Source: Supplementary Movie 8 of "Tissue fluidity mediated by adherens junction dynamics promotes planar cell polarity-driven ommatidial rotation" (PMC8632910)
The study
The authors film the developing Drosophila eye in living pupae while ommatidia (clusters of photoreceptor cells) rotate among the surrounding interommatidial cells, and test what the kinase Nemo (Nmo) does in this tissue.

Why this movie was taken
It belongs to laser ablation experiments used to compare the mechanics of cell junctions between genotypes. A femtosecond near-infrared laser cuts a single junction between interommatidial cells, and the tissue is then filmed on a spinning disk confocal. The signal, shown in white, is E-cadherin::GFP, which marks adherens junctions and so outlines the cells. Top panel: control. Bottom panel: nmo P1/DB, a loss-of-function combination of a hypomorphic and a null allele. The printed clock (min:sec) runs from 00:00 to 03:00 over 91 frames, about 2 s apart. No scale bar is given; whether the first frame precedes the cut is not stated.

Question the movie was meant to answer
How do the cut junction and the neighbouring junctions behave over time after ablation, and does this differ between control and nmo mutant tissue?

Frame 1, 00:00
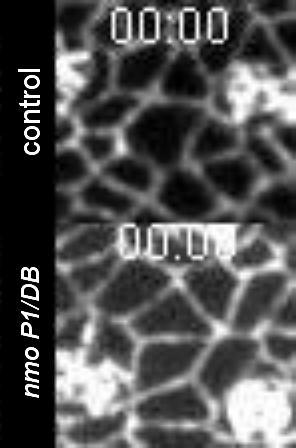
Interommatidial cells form a continuous epithelial sheet around the photoreceptor clusters of the pupal eye, and both tissues still look mechanically connected here. E-cadherin binds neighbouring cells at their adherens junctions and, through catenins, links these contacts to cortical actomyosin. In epithelia generally, myosin pulls along each junction, and neighbouring junctions balance that pull where they meet at vertices. Because ommatidia must rotate within this sheet, the tension and compliance of the surrounding cells probably influence how easily a cluster turns.

The E-cadherin::GFP outlines are unbroken around the interommatidial cells in both genotypes, with no clear gap to mark a cut, so the tissue is either uncut or has barely begun to respond. The dense masses at the margins are probably the ommatidial clusters, where many small apical contacts crowd together. In the nmo field, many junctions run nearly straight between bright vertices, as expected under tension, but straightness alone does not measure force, and brightness cannot be compared safely between panels.

Severing one junction removes its pull. How fast its vertices then separate reports tension relative to viscous drag, while later movement of the neighbours shows how the network redistributes load, and whether Nemo alters either.

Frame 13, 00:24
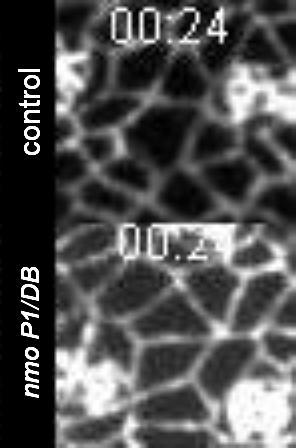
Both epithelia stay close to mechanical balance over these 24 seconds, with no recoil in either genotype. The interommatidial cells keep the same neighbours, and their E-cadherin outlines remain continuous. In the nmo tissue, the bright vertices where several straight junctions meet hold their spacing, and the control cells around the large central cell shift only slightly, no more than frame-to-frame wobble.

In other epithelia, vertices freed from a tensed junction typically separate fastest in the first seconds after the cut. Their stillness here therefore suggests that this stretch is a pre-cut baseline, though a cut made before recording or one that released little tension is not excluded. Stable vertices do not mean the junctions are slack: opposing actomyosin pulls can cancel at each vertex, so tension stays hidden until one junction is severed. So far, the frames give no evidence of a mechanical difference caused by losing Nemo.

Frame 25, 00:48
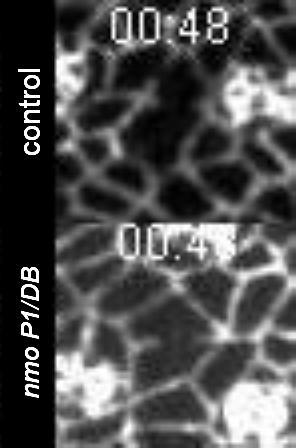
The epithelium loses one mechanical link in each genotype between 00:34 and 00:36, confirming that the earlier stillness was a pre-cut baseline. E-cadherin disappears from the middle of the target junction, leaving stubs attached to the old vertices, while the surrounding contacts persist.

Both pairs of freed vertices then separate, fastest in the first few seconds. In control, the elongated cell beside the cut is drawn away from it. Pull from the intact junctions is now unopposed, probably actomyosin tension restrained by viscous and cytoskeletal drag. By 00:48 the vertices stand about 18% farther apart in control and 12% in nmo, yet the distance gained looks nearly equal, because the nmo junction is longer.

One cut each, with different junction lengths and no scale bar, therefore cannot rank tension between genotypes. The contact above the control cut loses about half its E-cadherin signal within seconds, and the upper nmo contact about a quarter. Such an abrupt drop fits bleaching or laser damage near the cut, and neither contact shows a clear gap. Neither cut has resealed by 00:48.

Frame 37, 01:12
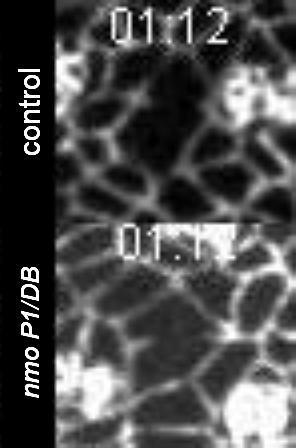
Both epithelia have passed from the initial recoil into slower relaxation, with the load probably spreading through intact neighbours while drag and cytoskeletal elasticity slow the movement. In control, the freed vertex keeps retreating with its stub, and the elongated cell beside it becomes shorter and blunter, so neighbouring cells are absorbing the displacement by changing shape.

The nmo tissue creeps at a similar pace. Its bright vertex moves outward, shortening the junction directly behind it, and the cell next to it becomes rounder with a more bowed wall. The opposite stub retreats about half as far, so pull or resistance probably differs around the two ends. By 01:12 the cut ends are about 32% farther apart than before the cut in control and 24% in nmo.

A weak spot is also appearing in nmo. Along the lower border of the cut cells, the E-cadherin link just beside a three-cell vertex thins markedly, while the rest of that border stays strong. The contact is still continuous, so it may be losing adhesion under added load. Neither cut reseals.

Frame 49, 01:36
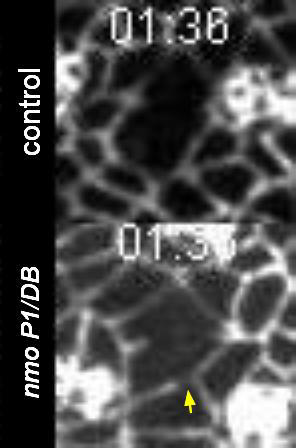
The nmo epithelium now appears to lose a second contact, one the laser did not target. Along the lower border of the two cells flanking the cut, the E-cadherin link to a three-cell vertex, already thin at 01:12, fades progressively. By 01:32-01:36 a gap separates the junction's end from the vertex, where the authors' arrow points. The ends part gradually, so this looks like slow loss of adhesion rather than fast recoil.

Probably the cut shifted load onto this perimeter, and the contact lacked enough E-cadherin or actin anchorage to hold it. Loss of Nemo may therefore weaken junctions. Thinning that develops over tens of seconds argues against direct cutting, but delayed laser damage, focus drift or bleaching remain possible, since other nmo junctions also dim.

Both original cuts are still opening. Control vertices are now nearly half as far apart again as before the cut, against about a third in nmo, and control cells keep deforming as they take up the movement. The control network has thus not settled, but it shows no comparable delayed gap.

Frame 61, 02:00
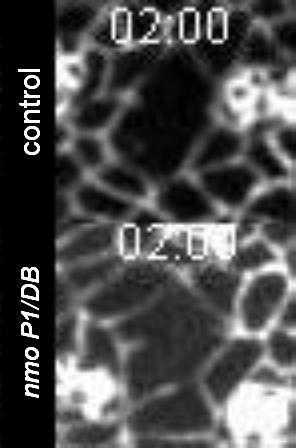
The second break in the nmo tissue persists and widens, so the loss of adhesion looks lasting rather than a momentary dip in signal. The lower border still ends as a blunt E-cadherin stub short of its former three-cell vertex. The stub hardly moves; the gap grows mainly because the neighbouring cell's wall withdraws. Its two remaining segments now meet in a smoother bend, as expected of a wall no longer tugged by a third junction. Faint signal between the ends means thin residual contact, perhaps out of focus, cannot be excluded.

The original nmo cut also keeps opening. With two links weakened, the load probably passes through the surviving perimeter: one upper border of the cut cells visibly stretches without breaking, while the fainter one beside it holds its signal.

Control cells continue to move at a similar pace, their cut ends creeping farther apart as neighbours give way. Their network absorbs this without a delayed break, though neither genotype reseals, and one pair cannot show how common this difference is.

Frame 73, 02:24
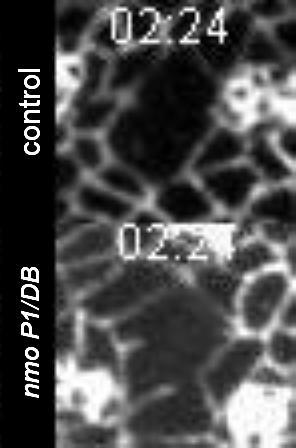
The nmo epithelium keeps opening slowly without restoring either lost link. At the second break, the E-cadherin stub stays short of its former three-cell vertex, and the faint signal that bridged them at 02:00 is now almost gone, which fits continuing loss of adhesion. The gap widens further as the neighbouring cell's wall draws back, so some tension probably still pulls on the freed edge. Membranes may also still touch below the adherens belt, where septate junctions normally lie; this marker would miss them.

The upper contact beside the cut cells dims slightly, but its vertices keep their spacing and its border does not buckle. I would not call this a third rupture: E-cadherin may be thinning under redistributed load, or bleaching and focus may explain it.

Control cells keep their neighbours, but their cut ends also creep apart and the elongated cell behind the freed vertex keeps shortening. Nearly two minutes after cutting, both networks are relaxing more slowly than before and neither has reached balance. Only nmo has a clear delayed gap in a neighbouring contact.

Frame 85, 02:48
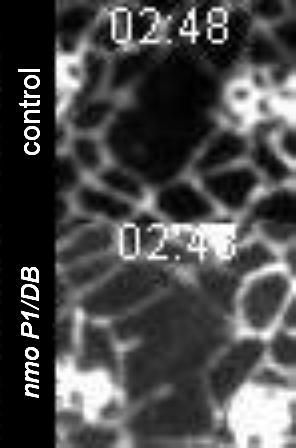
The nmo epithelium stays opened, with both lost links unrepaired more than two minutes after the cut. At the second break, the E-cadherin stub and the neighbouring cell's bent wall drift a little farther apart in slow creep. The wall itself looks fainter at its bend, with no new stub growing out to meet the old one, so neither side shows signs of rebuilding the contact. Rebuilding would probably need fresh E-cadherin clustering and actin assembly. In the companion nmo gain-of-function movie, a severed junction closes most of its gap in just over a minute, so time alone need not prevent repair.

The upper contact beside the cut remains a straight line between vertices that hold their spacing, but its E-cadherin signal keeps falling. It has not visibly parted, and focus or bleaching may explain part of the loss.

Control cells keep their contacts, but their cut still opens slowly and remains unsealed. Their network carries the redistributed load without a delayed break like the one in nmo, the clearest contrast in this pair.

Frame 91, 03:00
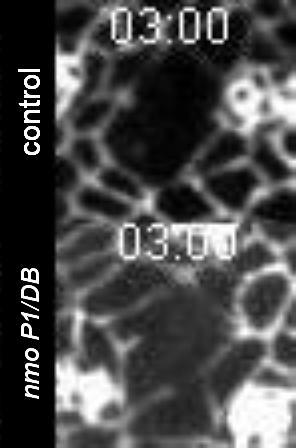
Both networks end the recording with their cut vertices almost at rest, neither laser cut resealed and the second nmo gap still open. Control cells keep their neighbours, so intact junctions are carrying the redistributed load without a visible delayed failure.

The nmo upper contact is less certain than before. Its thin E-cadherin line sinks almost to background, and by 02:58-03:00 its middle is nearly untraceable and the cell edge there looks gently rounded rather than straight. The contact may be slackening or losing adhesion, but its vertices do not spring apart, so focus or bleaching could also explain this. I would count one secure secondary break and this as a possible second.

Overall, the two cuts open by similar amounts, so this pair gives no clear sign of a tension difference. The delayed gap in nmo suggests that loss of Nemo alters junction robustness, perhaps through weaker cadherin-actomyosin coupling. Testing that needs recoil rates and break frequencies from many cuts; this pair cannot show how such changes affect ommatidial rotation.

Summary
Interommatidial cells form a sheet in which cadherin-based junctions, probably pulled by actomyosin, balance one another at vertices. Both tissues are stable until one junction is cut between 00:34 and 00:36. Its E-cadherin line breaks and the freed ends part, while the remaining network takes up the load.

Both openings then enlarge for more than two minutes, fast at first and ever more slowly, almost stopping by 03:00. In control the freed vertex retreats and the elongated cell behind it shortens by about a third. In nmo both ends retreat, and one upper border of the cut cells stretches by roughly 40% without breaking.

In nmo, a second, untargeted contact beside a three-cell vertex thins from before 01:12 and shows a gap by 01:32–01:36. The gap roughly doubles by 02:48, mainly as the neighbouring cell's wall withdraws, so this perimeter probably still carried some tension. Neither laser cut reseals.

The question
Partly. In both genotypes the cut ends separate (00:00 versus 00:48) and keep parting (01:36, 02:24, 03:00). The distance gained is nearly the same in the two panels. Relative to starting length it is larger in control (about 18% versus 12% at 00:48; 73% versus 53% at 03:00), but the nmo junction is longer and no scale is given. The clearest difference is among neighbours: nmo develops a delayed break at the arrow (01:36) that enlarges, whereas the lower and lateral control contacts stay sharp. Control is not flawless: a contact above its cut dims abruptly with the cut and stays very faint, without a clear gap, perhaps from bleaching or laser damage. The pair supports weaker junctions without Nemo, which fits earlier evidence that Nemo promotes rotation at least partly through cadherin-based adhesion (PMC6731590). One cut each cannot establish it or compare tension.

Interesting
First, the nmo break forms beside a three-cell vertex, leaving a long stub on the other side. Vertices may be weak points without Nemo; in fly embryos, losing the vertex adhesion protein Sidekick makes apical gaps more numerous and longer-lived (PMC6894751). Location: fairly sure; cause: speculative. Test by mapping many breaks and imaging Sidekick with actin and α-catenin.

Second, the nmo contact above the cut loses signal throughout and is nearly untraceable by 03:00. Failure could be spreading, but its vertices stay put and dimming is widespread (low confidence). Test with a membrane marker, z-stacks and uncut bleaching controls.

Third, surrounding cells deform differently: the control cell behind the freed vertex shortens and shrinks, while an nmo cell beside the cut rounds up within a strong, continuous E-cadherin border. Rounding could mean its own cortex now dominates over outside pull; entry into mitosis is another possibility. The shape change is clear; the mechanism is a guess. Test by imaging myosin during ablation and repeating cuts with Rho-kinase inhibited.

